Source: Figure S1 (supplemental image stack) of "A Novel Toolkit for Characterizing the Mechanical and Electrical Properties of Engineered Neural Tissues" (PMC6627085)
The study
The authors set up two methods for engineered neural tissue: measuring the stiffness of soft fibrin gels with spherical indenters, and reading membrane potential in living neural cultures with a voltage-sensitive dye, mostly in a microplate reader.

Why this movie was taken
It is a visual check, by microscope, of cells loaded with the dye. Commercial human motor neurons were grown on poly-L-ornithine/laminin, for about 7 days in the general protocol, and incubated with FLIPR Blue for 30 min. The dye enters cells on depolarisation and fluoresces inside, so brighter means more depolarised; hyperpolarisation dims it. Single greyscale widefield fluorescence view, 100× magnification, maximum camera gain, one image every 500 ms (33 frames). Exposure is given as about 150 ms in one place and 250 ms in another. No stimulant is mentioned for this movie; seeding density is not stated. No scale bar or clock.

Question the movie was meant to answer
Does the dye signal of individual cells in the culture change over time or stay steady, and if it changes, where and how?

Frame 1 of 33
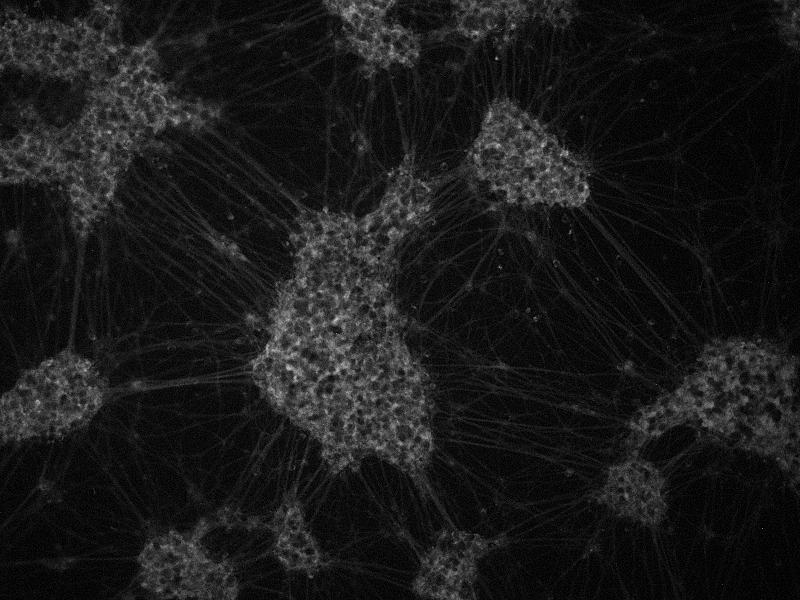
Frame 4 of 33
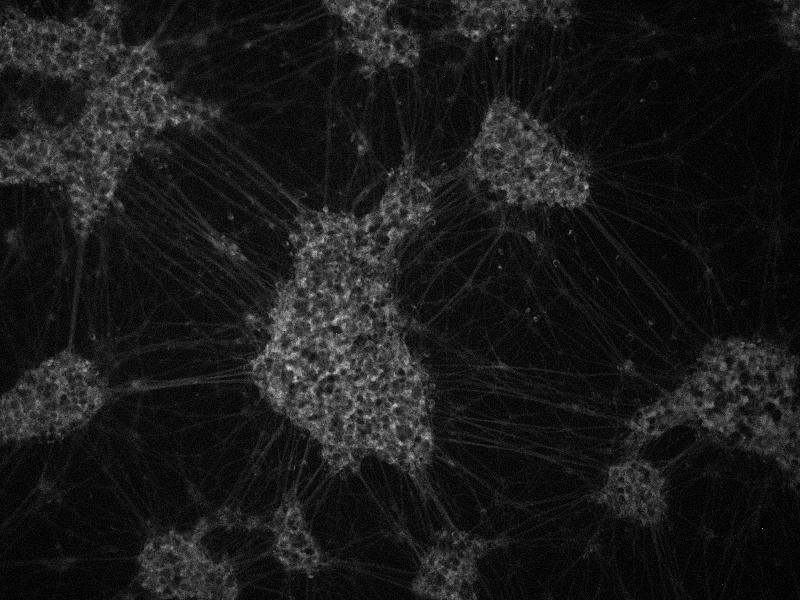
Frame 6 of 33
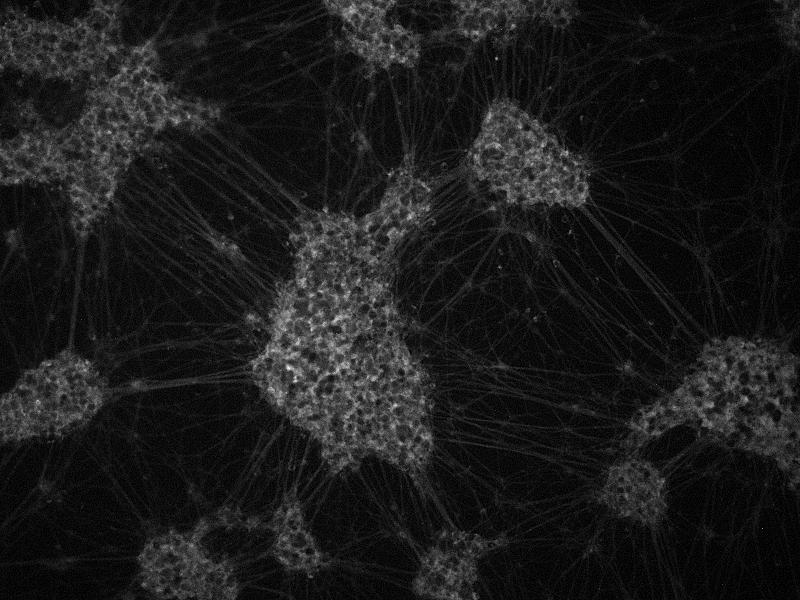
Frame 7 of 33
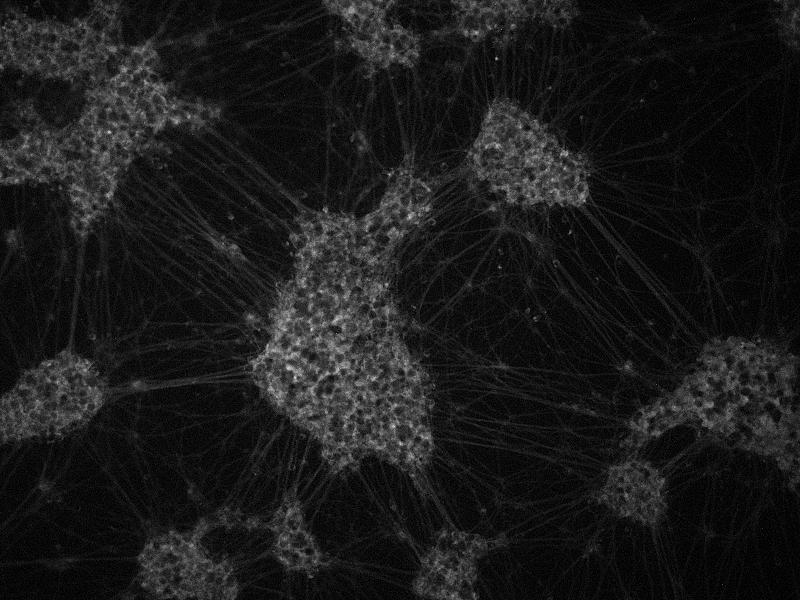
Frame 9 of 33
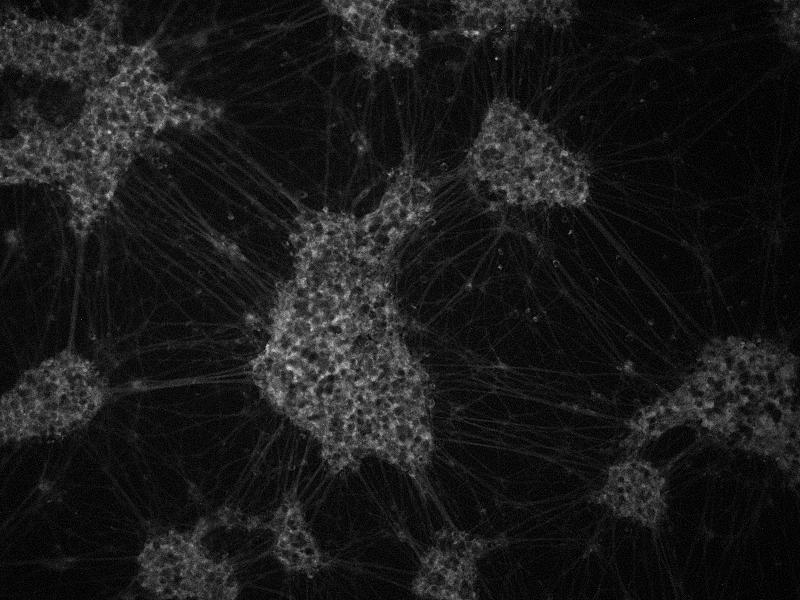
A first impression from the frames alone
The mosaic of bright and dim cells changes smoothly over seconds, which a broad light change does not explain. The notes attribute regional rises and falls to uneven light. They also record that the fine pattern of bright cells within each cluster evolves gradually, for example from the frame-5 state through 27-31 to the frame-6 state. A broad patch of light scales neighbouring cells together and cannot reorder them. The gradual pace over seconds suits a slow redistribution dye, so unsynchronised voltage drifts of single cells could be hidden under the regional fluctuation. Slow focus drift, fine-grained (speckle-like) excitation or correlated camera noise could also do it.

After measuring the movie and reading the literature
Cell-sized spots flash independently in neuron culture
Once its shuffled frames are put back in order, the movie shows cell-sized spots brightening for a second or more at different times from their neighbours, which simulated camera noise, movement, defocus and moving fine-grained light did not reproduce; that the cause is nerve-cell voltage is untested.

The first reader saw the pattern of bright and dim cells change gradually and suspected single-cell voltage changes. The observation is confirmed. The interpretation is supported for local cell activity and untested for voltage: there is no toxin, fixed-cell or slide control, and no second movie.

The stored frames are out of order. Similarity gives one best chain, 25 down to 6, then 31-27, 5-1, 33, 32, 26. Bleaching, settling drift and step skew favour that direction, but single events rise and fall almost equally fast.

The pattern persists for one to two frames and renews. Smoothness is also present inside the unbroken stored run 24-6 (0.71), so sorting did not create it. Noise alone produced 1 site, against 711 tested real sites.

Brightening takes the form of single spots in 507 of 513 in-cluster and 197 of 198 outside sites; no synthetic motion or defocus site does. This does not exclude patchy light: simulated moving fine-grained light passed the same test in 307 of 307 sites. A further test does separate them. The same places stay active in both halves of the movie (rho 0.50 in clusters, 0.37 outside), whereas six simulations of moving light gave -0.02 to 0.06, and at most 13 strong outside sites against 126. A fixed pattern flickering point by point was not simulated.

Most strong sites, 126 of 173, lie outside clusters, and only 47 of 549 in-cluster sites are strong. At 125 of 125 tested outside sites the spot changed over three times more than bright structure beside it, although selection inflates this. Cluster changes are weaker, and cell outlines were not segmented. Neighbours are nearly independent after local normalisation, but strong sites follow their surroundings weakly (0.27 against 0.04).

Regional changes recur three times over a fan of fibres (by eye). They may be travelling activity rather than uneven light, but strong cluster-to-surround correlation would fit either.

The likely explanation is spontaneous activity of individual cells. The decay of about 1.4 s is faster than 4-8 s published for the dye, and the paper names a GFP filter, so a non-voltage signal remains possible.

The paper says active cells visibly brighten as neurons fire spontaneously, but shows no traces or counts. Fairless et al. reported such rises with this dye in hippocampal cultures; calcium studies show similar mixed activity in clusters. This is a new case of a known kind. The stack must be reordered before kinetics are read from it.

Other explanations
1. Moving or flickering light. Against my first report: simulated fine-grained light at 3.5% contrast passes the blob test in 307 of 307 in-cluster sites and matches their smoothness and skew (autocorrelation 0.56 against 0.57; skew 0.48 against 0.49), and the grain is similar in clusters and elsewhere. Blob shape therefore does not exclude it. What does: activity stays at fixed places (rho 0.50 against about 0), and no simulated contrast from 3.5 to 7% gives more than 13 strong sites outside clusters, against 126. A light pattern fixed in place that flickers independently point by point was not simulated. About 5%.
2. Local movement or focus drift: a fixed-place map alone would allow it, since moving edges repeat. Against: 0 of 677 synthetic-motion and 0 of 293 synthetic-defocus sites look like blobs, 704 of 711 real ones do. Whole-field drift is about 0.15 px per axis. About 4%.
3. Camera noise or compression: 8-pixel block edges exist, and row/column phases of strong sites are not perfectly even (14-36 per bin). Noise alone gave 1 site against 711. Under 2%.
4. Cell signal other than voltage (calcium-like, mitochondrial, glial): nothing here excludes it; about 23%.
5. Sorting artefact: excluded by the unbroken run. Direction of time is not fully settled.

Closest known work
Nearest: PMC3596405 (Fairless 2013; passages opened). Same: this dye, spontaneous rises in single somata and neurites, quick rise and slower decay, oscillations read as spike trains, 4-8 s time constant. Differs: hippocampal neurons and regions of interest; no field-wide map of human motor neurons in the passages read. 
PMC6739638 (passages opened): clusters of human organoid-derived neurons joined by neurites; individual non-synchronised calcium activity at 16 days, bursts plus individual activity at 30 days. Same pattern; different dye and cell type.
PMC3342170 (passages opened): NT2 neuron clusters, sporadic and synchronised calcium activity, spread along processes to distant clusters; mean interval 63 s.
PMC9581577 (not opened; abstract opening only): clusters in iPSC spheroid networks on electrodes.
Left as new: a cell-by-cell, field-wide account with this dye in human motor-neuron aggregates, and the frame-order error. Six searches of titles and abstracts found no match.

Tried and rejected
The blob test was first read as excluding patchy light; a light simulation passed it 307 of 307, so that argument was dropped and replaced by the fixed-place test. The claim that fibre variance is twice that of clusters was dropped because the fibre mask contains bright cell bodies. The claim that strong events fill every cluster was narrowed to 9 of 14 regions. Fine-grain covariance did not separate light from cells by itself. Two scripts failed and were rerun (last part); the 6% light simulation in a check did not print and was replaced by a check. Site counts depend on thresholds and on selection for local change.

